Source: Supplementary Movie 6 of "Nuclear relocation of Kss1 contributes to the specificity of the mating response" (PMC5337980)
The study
The author tags the MAP kinase Kss1 with a yellow fluorescent protein in budding yeast, adds mating pheromone (α-factor), and measures Kss1 in the nucleus and cytoplasm in strains with altered signalling. Fus3 is the other MAP kinase activated by mating pheromone.

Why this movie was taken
It tests the role of Fus3 kinase activity. The cells carry Kss1-AeF-YFP, mutated so that its activation loop cannot be phosphorylated, and Fus3-as, a Fus3 version that the drug NAPP1 can block. They received 5 µM NAPP1 20 to 30 min before pheromone; a separate movie shows the DMSO control. α-factor (1 µM final) is added at time 0. Left: brightfield. Middle (cyan): histone Hta2-CFP, marking nuclei. Right (yellow): Kss1-AeF-YFP, display range 100-400. Widefield, 40x oil objective, 30 °C. The printed clock runs from -3 to +14 min over 18 frames, about 1 min apart. No scale bar.

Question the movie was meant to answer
With Fus3 kinase inhibited, how is Kss1-AeF distributed between nucleus and cytoplasm before and after pheromone, and does this change over time?

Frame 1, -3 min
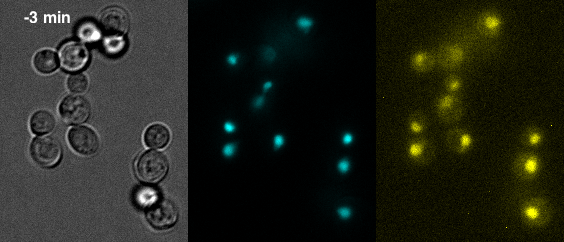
These are budding yeast that respond to α-factor, presumably haploid *MATa*. In such cells, other work shows, the pheromone receptor releases Gβγ, which recruits the Ste5 scaffold and drives the kinase cascade Ste20, Ste11, Ste7. Ste7 then phosphorylates Fus3 and Kss1 [PMC12187013]. Unphosphorylated Kss1 is known to bind the transcription factor Ste12 and its repressors Dig1/Dig2, a likely nuclear anchor: in the companion movie of cells lacking Dig1 and Ste12, nuclear enrichment of Kss1 is much weaker. Here Kss1-AeF cannot be phosphorylated on its activation loop, so any movement after pheromone must come from something acting around it. Blocking Fus3-as with NAPP1 asks whether that something is Fus3 activity, perhaps through phosphorylation of the Ste12/Dig complex.

Three minutes before α-factor, with the drug already present, Kss1-AeF is concentrated in nuclei: its brightest spots coincide with Hta2-CFP, over a weaker cytoplasmic haze. Nuclear enrichment therefore needs neither Kss1 activation-loop phosphorylation nor, probably, basal Fus3 activity, though no pre-drug frame is available. Kss1-AeF level or contrast varies between cells; where Hta2 is also dim and blurred, the nucleus is probably out of focus.

Several cells are still cycling, in mother-daughter-like pairs. In the central small-large pair a thin Hta2 bridge joins the two nuclei, as expected of a bud and mother finishing anaphase. None shows a mating projection. Three highly refractile cells lack clear nuclear signal and are probably out of plane or unhealthy.

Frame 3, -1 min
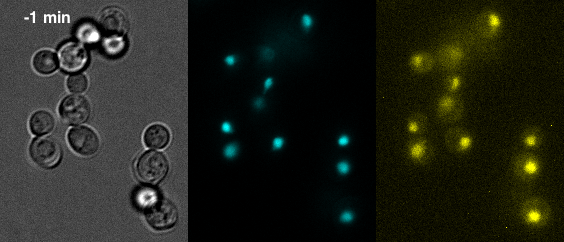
Kss1-AeF holds a steady pre-pheromone distribution: it stays concentrated over the Hta2-marked nuclei, with a weaker cytoplasmic pool, and shows no consistent shift either way. With Fus3-as presumably still blocked, this is the baseline for judging any response to α-factor. A stable average does not mean the molecules are still; Kss1-AeF probably exchanges between nucleus and cytoplasm, with nuclear binding keeping the balance.

The nuclei themselves move and change outline slightly, probably pulled by cytoplasmic microtubules, and Kss1-AeF follows them. In the lower cell of the left-hand pair, Kss1-AeF becomes dimmer and broader, but Hta2, a chromatin protein, blurs with it, so this looks like the nucleus leaving focus rather than Kss1 export.

The central small-large pair is dividing its nuclei: between -3 and -1 min the two Hta2 masses move about a fifth farther apart and the chromatin bridge between them thins, so this is probably a bud and mother in late anaphase. Kss1-AeF stays with both chromatin masses as they part, although the larger cell's nucleus is blurred. No cell changes shape noticeably.

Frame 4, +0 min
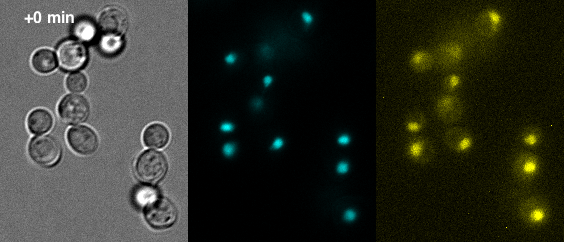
Kss1-AeF has not visibly redistributed as α-factor is added: it remains concentrated over the Hta2-marked nuclei, with the same weak cytoplasmic pool. In other work, receptor binding and G-protein activation begin within seconds, while MAP kinase phosphorylation builds over minutes, so signalling may be starting at the membrane without yet altering nuclear binding. The transmitted light brightens abruptly between -1 and 0 min, as it does in the companion movies, so the liquid was probably added in that gap and the cells have had pheromone for about a minute at most. The frame still serves as the last reference point.

In the lower cell of the left-hand pair, Kss1-AeF and Hta2 become more compact together, supporting the earlier reading that focus, not export, had blurred them. In the large central cell both signals are weak and diffuse, so its softer Kss1-AeF is not evidence of export. The cell beside the large upper-left cell has slightly more diffuse Kss1-AeF over still-compact Hta2, but the difference is within frame-to-frame flicker.

The chromatin bridge in the central small-large pair has thinned further as the nuclei keep moving apart, so pheromone has reached this pair near the end of nuclear division. No cell has begun a mating projection, as expected this early.

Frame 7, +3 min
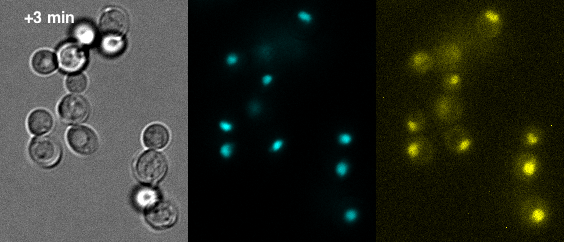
Kss1-AeF remains nuclear through the first three minutes of pheromone: its brightest spots still coincide with Hta2, and no matching rise in the cytoplasmic pool appears across the cells. The typical nuclear-to-cytoplasmic ratio is within about a tenth of its starting value. In the companion DMSO movie, where Fus3-as is active, that ratio has already dropped by about a fifth by +2 to +3 min. With Fus3-as presumably blocked here, the contrast fits a need for Fus3 activity to loosen Kss1's nuclear binding, perhaps to Ste12/Dig complexes. The upper cell of the left-hand pair has slightly weaker nuclear Kss1-AeF, but the change is close to flicker.

In the oval cell below the central large cell, a round compartment, probably the vacuole, becomes clearer. Its nucleus lies to one side, while faint Kss1-AeF outlines the surrounding cytoplasm, so this ring need not mean export.

The small central cell has completed its nuclear separation: the chromatin bridge has been gone since +1 min, its nucleus is compact, and it now lies more than one and a half times as far from its partner's as at -3 min. This supports the late-division reading, and shows that pheromone did not stop a division already under way. In the uppermost cell, the nucleus has shifted toward the tip, where a bright point now stands out at the cell edge. No clear mating projection has formed.

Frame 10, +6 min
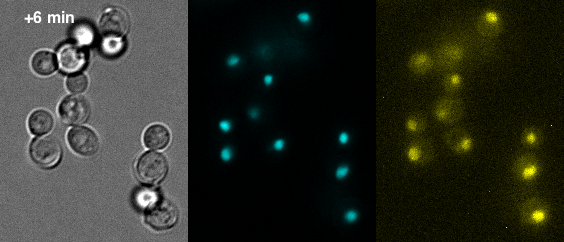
Kss1-AeF is still held mainly in nuclei six minutes into pheromone: it stays concentrated over Hta2, with no shared rise in the cytoplasm. The two larger right-hand cells look brightest, but their nuclei sit near the top of the display range, so a small loss there would be hidden; the dimmer cells are the better test. In the DMSO companion, nuclear Kss1-AeF is down by about a quarter by now, so a merely slow response becomes less likely and retention fits better with a need for Fus3 activity. The movie does not itself confirm that the pheromone signal arrived. The upper cell of the left-hand pair and the oval central cell show weaker nuclear Kss1-AeF over compact, nearly undimmed Hta2, so a partial loss in a minority of cells is likely.

In the large central cell, Hta2 and Kss1-AeF sharpen together, consistent with its nucleus moving toward focus rather than with Kss1 import. The oval cell's chromatin has carried a short tail on one side since before pheromone; it is longest at +4 min, then largely rounds up, probably through forces on the nucleus. No division follows.

The lower right-hand cell begins to show a slight shoulder at its edge, and the bright point at the tip of the uppermost cell persists. No cell has begun a clear mating projection.

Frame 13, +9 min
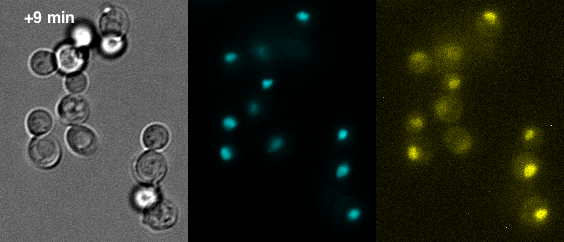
Kss1-AeF is still retained in most nuclei nine minutes into pheromone: peaks persist over Hta2 in the right-hand group, the left-hand pair and the uppermost cell. With Fus3-as presumably blocked, this continues to favour Fus3 activity as what normally loosens Kss1's nuclear binding, since in the DMSO companion nuclear Kss1-AeF stays about a quarter below its starting level.

Retention is not uniform. In the oval central cell, Kss1-AeF fades from a nuclear spot at +7 min to near-even signal at +9 min, but Hta2 dims and broadens over the same minutes, so the nucleus probably drifted out of focus or flattened beside the vacuole, which is large and clear in this frame; some real loss cannot be excluded. The small cell beside the large upper-left one has diffuse Kss1-AeF at +6 and +9 min but a clear peak at +8 min, and its Hta2 dips modestly in the same two frames. This is fluctuation or focus, not a progressive loss. The upper cell of the left-hand pair has a broader, dimmer Kss1-AeF spot, and its Hta2 has dimmed too.

The lower right-hand cell is growing an outgrowth: the shoulder at +6 min is a distinct bump by +9 min, while Kss1-AeF stays in its nucleus. It is probably an emerging bud from a cell already committed to division. No clear mating projection has formed.

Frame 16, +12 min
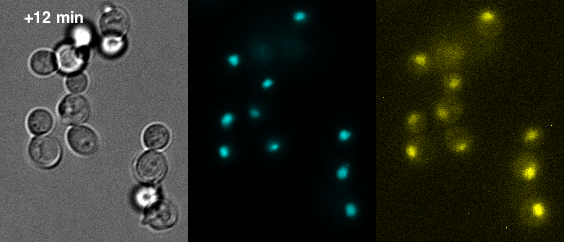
Kss1-AeF remains held in nuclei twelve minutes into pheromone, and the cells that had looked diffuse show nuclear peaks again. In the small cell beside the large upper-left one, Kss1-AeF is still soft at +10 min but concentrated over Hta2 at +11 and +12 min, where Hta2 is also brighter than before. Its earlier dips therefore do not point to a Fus3-independent release route; brief exchange or a slight focus mismatch could explain them.

In the oval central cell, chromatin is stretched at +10 and +11 min, while the vacuole is prominent, then compact at +12 min as a Kss1-AeF spot returns over it. Their joint sharpening supports nuclear movement, focus or pressure from the vacuole, rather than export and re-import. The large central cell similarly regains a nuclear Kss1-AeF peak as its Hta2 tightens.

The upper cell of the left-hand pair has modest Kss1-AeF, about two-thirds of its starting nuclear level, over Hta2 that is recovering, so a partial loss there remains likely. Overall, persistent retention, against the sustained drop in the DMSO companion, fits Fus3 activity being needed for release. The lower right-hand cell's outgrowth keeps enlarging; no clear mating projection has formed.

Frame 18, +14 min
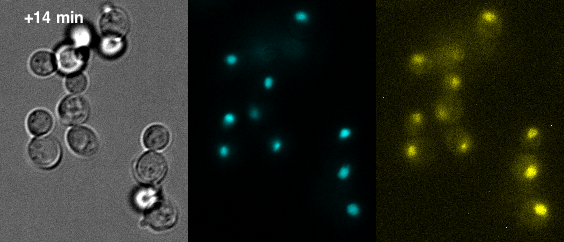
Kss1-AeF stays concentrated in nuclei to the end, fourteen minutes after α-factor, with peaks over Hta2 and no shared rise in the cytoplasm. The typical nuclear-to-cytoplasmic ratio ends close to where it began; the small decline in nuclear brightness is about what the whole cells lose. The oval central cell keeps its nuclear Kss1-AeF spot at +13 and +14 min, further weakening the case for export there, though the spot is fainter than before pheromone. In the large central cell, Kss1-AeF softens as Hta2 dims and spreads, so its nucleus is probably leaving focus again. The upper cell of the left-hand pair ends with a distinct nuclear peak about a fifth weaker than at the start, while its Hta2 has largely recovered, so a small loss in that cell is likely.

Across the movie, Kss1-AeF shows no sustained shared redistribution. In the DMSO companion it leaves nuclei within two to three minutes, so retention here supports a requirement for Fus3's catalytic activity, perhaps on Ste12/Dig partners; Ste7 could still phosphorylate Fus3-as despite NAPP1.

The lower right-hand cell's outgrowth is now a small rounded knob, narrowed at its base and about a quarter of the cell's width, which looks more like a bud than a mating projection. Budding here suggests a cell that had passed Start before pheromone. The absence of clear projections adds little: fourteen minutes is early, and both MAP kinases are probably inactive.

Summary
In unstimulated yeast, Kss1 is thought to be anchored in the nucleus by Ste12 and its Dig repressors; in a companion movie without Dig1 and Ste12, its nuclear enrichment is about half as strong. In other work, α-factor activates the Ste5-scaffolded cascade, whose kinase Ste7 phosphorylates Fus3 and Kss1. Kss1-AeF cannot receive that activation-loop phosphorylation, so its release would have to come from changes in its partners. NAPP1 tests whether Fus3 kinase activity makes those changes.

From -3 to 0 min, Kss1-AeF was concentrated over Hta2-marked nuclei, typically two to four times above the cytoplasm. After pheromone it remained there through +14 min, with the typical ratio within about 10% of its start. The oval central cell lost its nuclear peak around +9 min as Hta2 dimmed and spread, then regained it by +12 min, which fits a nucleus moving or flattening better than export and re-import. The small upper-left cell fluctuated, diffuse at +6 and +9 min but not at +8 min, and was clearly nuclear from +11 min. The upper cell of the left-hand pair probably lost some nuclear Kss1-AeF. No shared, sustained release appeared.

The cell cycle continued meanwhile. The central small-large pair finished separating its nuclei, with the chromatin bridge gone by +1 min, and the lower right-hand cell grew a bud-like knob from about +6 min.

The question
With Fus3-as presumably inhibited, Kss1-AeF is mainly nuclear before pheromone and stays mainly nuclear afterward, with no lasting shift shared across the cells. Compare -3 and 0 min with +6, +9 and +14 min.

The DMSO companion makes this informative: with Fus3-as active, the nuclear-to-cytoplasmic ratio falls by about a fifth by +2 to +3 min and stays lower, mostly by 10 to 25%. Together the two movies support a need for Fus3 catalytic activity in releasing Kss1-AeF. This movie alone does not show that pheromone signalled or that NAPP1 blocked Fus3. In the companion with both kinases drug-sensitive, nuclear Kss1 with an intact activation loop still falls in some cells under NAPP1, so the drug does not seem to stop signalling upstream. The effect is modest, cells are few, focus changes, and the brightest right-hand nuclei saturate the display, so small losses there would be hidden.

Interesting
1. The lower right-hand cell gains a shoulder by +6 min that becomes a knob narrowed at its base by +14 min, and the uppermost cell shows a bright point at its tip from about +3 min, with its nucleus lying close by. These could be buds from cells already past Start when pheromone arrived; early projections seem less likely. Confidence is moderate for the first, low for the second, where debris is possible. Longer imaging with a septin or Whi5 marker would test it.

2. Smaller cells, such as the top right-hand one and the upper cell of the left-hand pair, have dimmer nuclear Kss1-AeF than their larger partners, yet a higher nuclear-to-cytoplasmic ratio, about 4 against 2.5. Smaller cells may simply contain less Kss1-AeF, with thinner cytoplasm adding less blur. Confidence is low to moderate. Z-stacks with tagged Ste12 or Dig1 would test whether binding sites differ.

3. Chromatin in the oval cell carries a tail from before pheromone to about +6 min and stretches at +10 to +11 min, then rounds up without division. Its vacuole is prominent at +9 to +11 min, so vacuolar pressure or microtubule pulling could deform the nucleus. Confidence in the shape change is moderate, in its cause low. Vacuole and tubulin imaging, with nocodazole, would test it.

